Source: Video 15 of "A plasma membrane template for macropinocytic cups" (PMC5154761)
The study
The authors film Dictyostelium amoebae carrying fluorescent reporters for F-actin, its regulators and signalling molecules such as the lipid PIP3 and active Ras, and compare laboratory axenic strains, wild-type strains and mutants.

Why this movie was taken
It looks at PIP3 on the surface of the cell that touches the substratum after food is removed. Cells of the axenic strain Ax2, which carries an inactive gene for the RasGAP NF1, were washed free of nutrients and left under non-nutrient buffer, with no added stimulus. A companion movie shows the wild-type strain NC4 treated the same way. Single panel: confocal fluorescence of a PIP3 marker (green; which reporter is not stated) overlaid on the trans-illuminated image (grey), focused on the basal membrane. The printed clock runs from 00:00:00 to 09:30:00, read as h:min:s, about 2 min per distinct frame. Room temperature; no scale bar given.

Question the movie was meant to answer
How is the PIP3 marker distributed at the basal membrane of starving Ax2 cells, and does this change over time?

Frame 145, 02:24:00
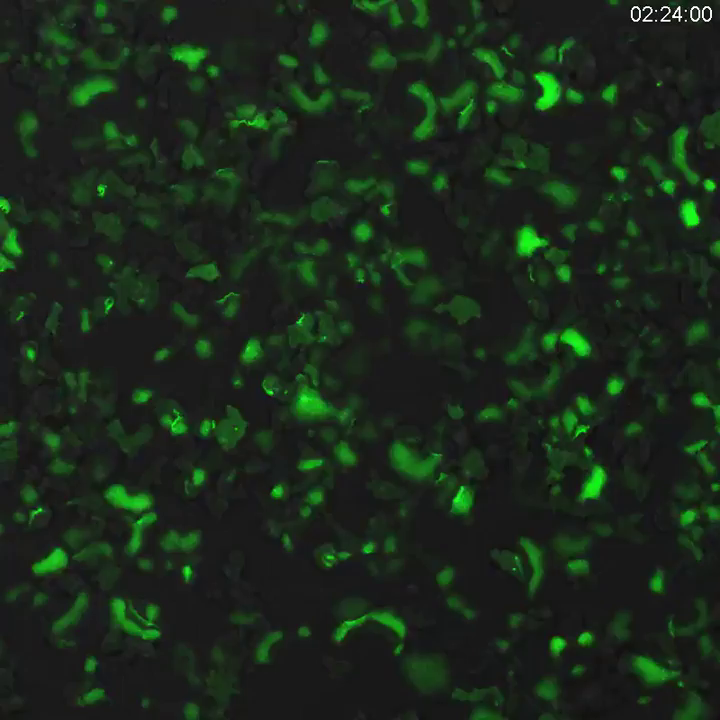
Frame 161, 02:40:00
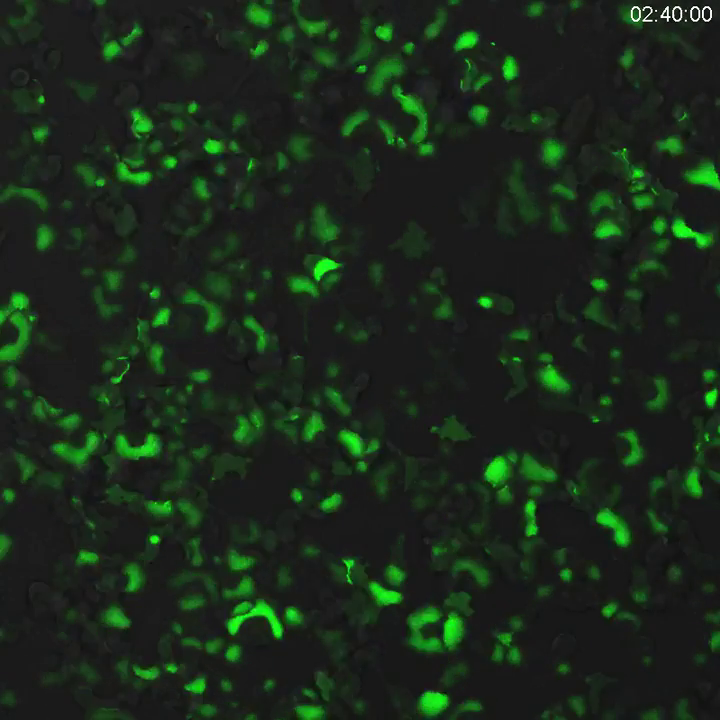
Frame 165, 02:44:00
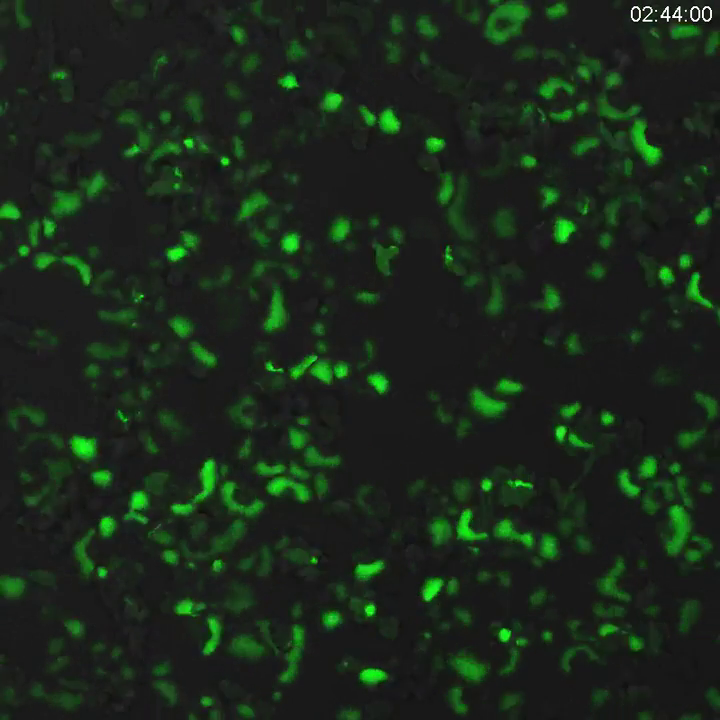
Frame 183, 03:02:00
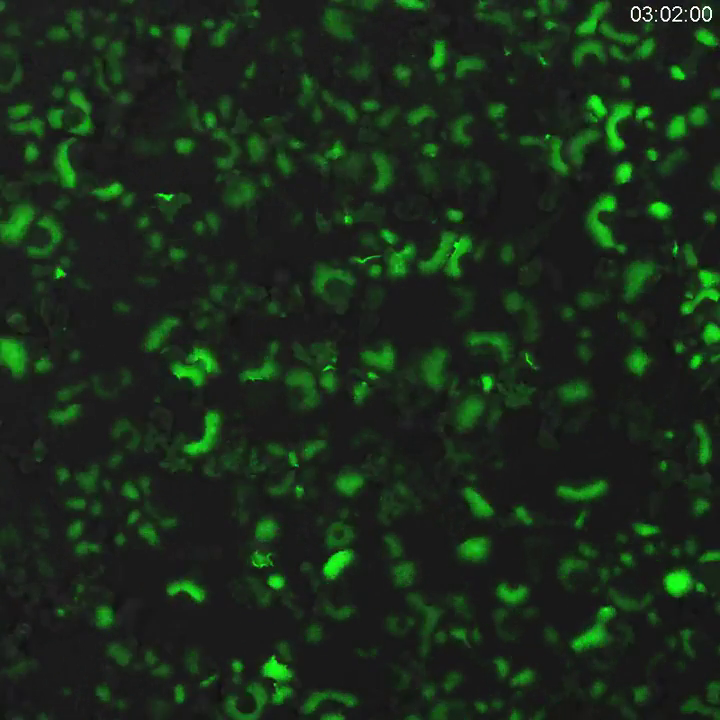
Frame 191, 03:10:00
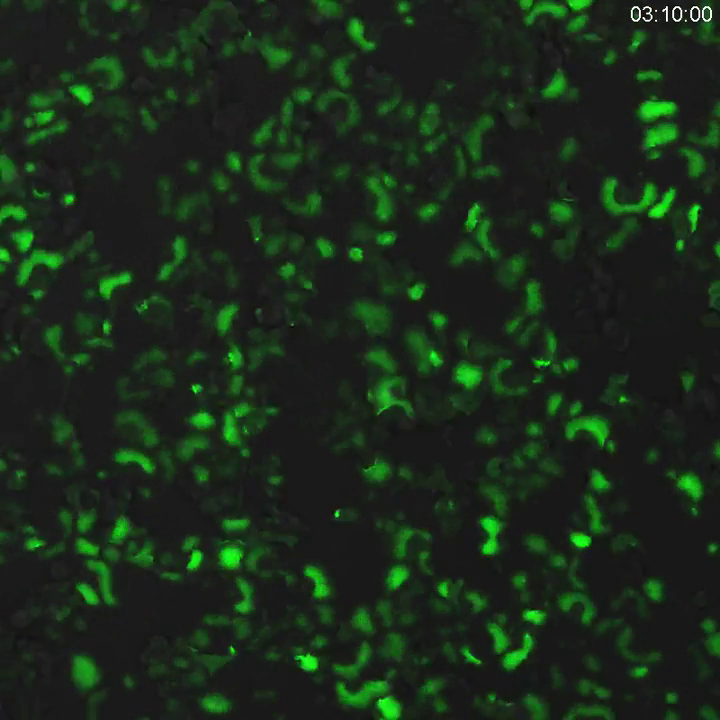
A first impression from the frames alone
Many broad PIP3 domains have soft edges while neighbouring flat cells are crisp: some may lie above the basal plane. Seen: within one frame, flat jagged cells and thin lines have sharp outlines, but many crescents and patches have blurred borders and no visible footprint around them. Some late domains, such as a bright U at 07:52, are sharp, so softness is not universal. At 08:41 and 08:57 a few soft half-moons lie beside sharply focused cells. Because sharp and soft structures share a frame, general defocus cannot explain this. Inference: many domain-bearing cells may have their PIP3 zone slightly lifted, as on a domed or cup-shaped underside, or the cell may sit on neighbours. The alternative is a truly graded PIP3 border on the basal membrane, with cytosol depleted of reporter making the body invisible. This bears directly on whether all the domains are basal waves.

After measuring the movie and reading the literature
Soft-edged PIP3 patches beside crisp flat cells
In one movie of starving amoebae, bright PIP3 patches have slightly softer borders than flat neighbouring cells; a patch that fades gradually inside a cell lying on the glass is enough to explain most of this, but the movie alone cannot tell that from a slight lift off the glass.

When food is removed, axenic Dictyostelium form broad PIP3 patches at the surface touching the glass. Many look blurred while flat neighbours look crisp, and the first reader asked whether some lie above the basal plane. The decisive test, a z-stack or TIRF of these same cells, is not available, so the height of any domain here is untested.

The difference itself is real and small. Bright wave-phase domains have a median border width of 4.2 px (3290 object-frames) against 3.35 for late flat cells (1023), and are softer than jagged dim cells in 31 of 34 frames. Less than 1 px of added blur makes flat cells match. There is no separate soft class: 320 of 3290 exceed 5.5 px, but blurring every flat cell equally puts 6.5-10.4% above that line too. A few cases stand out; one object near 07:52 stayed at 6-8 px in 8 of 8 frames.

I first argued that half the bright objects had a crisp side, as expected where a patch meets the cell margin. That compared unlike quantities. Compared properly, only 18% do, against 50% of flat cells, and evenly blurred flat cells behave much the same. Shape of the softness therefore cannot separate a graded border from slight defocus. Late bright objects are also crisp (1 of 30 above 5.5), so brightness alone does not bring softness.

What favours the ordinary reading comes mainly from elsewhere. The paper's side-view profiles show PIP3 falling over about 2-3 um at a patch border, close to the width here at a scale I inferred. Its basal view in Fig 6A shows a patch grading into a dim footprint whose outer margin is crisp. TIRF detects basal patches with fuzzy-looking borders. In Video 7 the one filmed basal wave is a flat sheet on the glass in side view, though that is F-actin in one vegetative cell. Other TIRF work found PIP3 almost undetectable outside the patch and the cell border hard to recognise, so a missing footprint is no sign of lifting; other TIRF patches do show a dim footprint.

Lifting stays open for some of the softest objects, such as half-moons within dim rounded bodies at 08:41 and 08:57; starved cells do carry dorsal protrusions at a higher focal plane. Thick-section glow and compression may add. Wild-type cells had 0 of 603 soft objects, but that movie is sharper overall. I put a graded basal border at about 65% for most soft borders and general lifting at about 15%. The paper's conclusion is not threatened.

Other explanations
(a) PIP3 on membrane slightly above the focal plane. FOR: softness round most of the border; one object soft in 8 of 8 frames among crisp neighbours; dim rounded bodies with a bright arc at 08:41 and 08:57. AGAINST as a general account: one filmed wave is flat on the glass; TIRF detects such patches; no distinct class. At 07:52-07:54 the soft object touches a faint angular transmitted-light outline, but it is unclear whether that is the same cell. About 15% for the bulk; about 35% for the softest tenth, lowered because uniform blur alone reproduces much of that tail.
(b) Out-of-plane glow from a thick optical section; pinhole not given. About 20%, and may add to either.
(c) Whole-frame defocus or field tilt: does not explain the within-frame difference (31 of 34 frames). Softness of neighbours was not positively correlated in 10 of 10 frames (none above the null 95th percentile; several negative, lower tail not tested). Corner and centre differ little in most frames but 4.01 v 4.61 at frame 183.
(d) Video compression: colour subsampling blurs all, blocks make dim outlines jagged. Could exaggerate a difference of under 1 px; not excluded for the bulk, but not for w 6-8.
(e) Movement during a scan: not testable.

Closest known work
Nearest: PMC5154761 (opened), the source: plots graded patch borders and shows basal patches by TIRF and confocal; does not compare patch and cell-edge sharpness. PMC3199247 (opened): TIRF line scans of Dictyostelium waves after latrunculin recovery, PIP3 almost undetectable outside, cell border hard to see; differs in treatment and method. PMC2851664 (opened): waves on the planar attached surface compared with phagocytic cups; no lifted membrane in the passages read. PMC3991602 (opened): starved cells with ventral waves and, at a higher focal plane, dorsal protrusions. PMC7616836 (opened; searched words absent). PMC3446687 not available. Others as search abstracts only. Left as new: only the edge-width numbers for this movie.

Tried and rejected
Edge width on green-minus-grey: no discrimination, limited by colour resolution. Crisp-side argument: wrong comparison, withdrawn after the like-for-like test; flat cells blurred by 0.8-1.0 px have as many such sides (446-669 of about 1015 below 3.35, against 1723 of 3290 bright). Transmitted-light texture round domains: same for soft and sharp, contaminated by codec ringing. Spatial clustering and tilt: no consistent effect. Signal inside crescents (14-17 units): blur-contaminated, not used. Softness v solidity rho 0.007, v brightness 0.10.

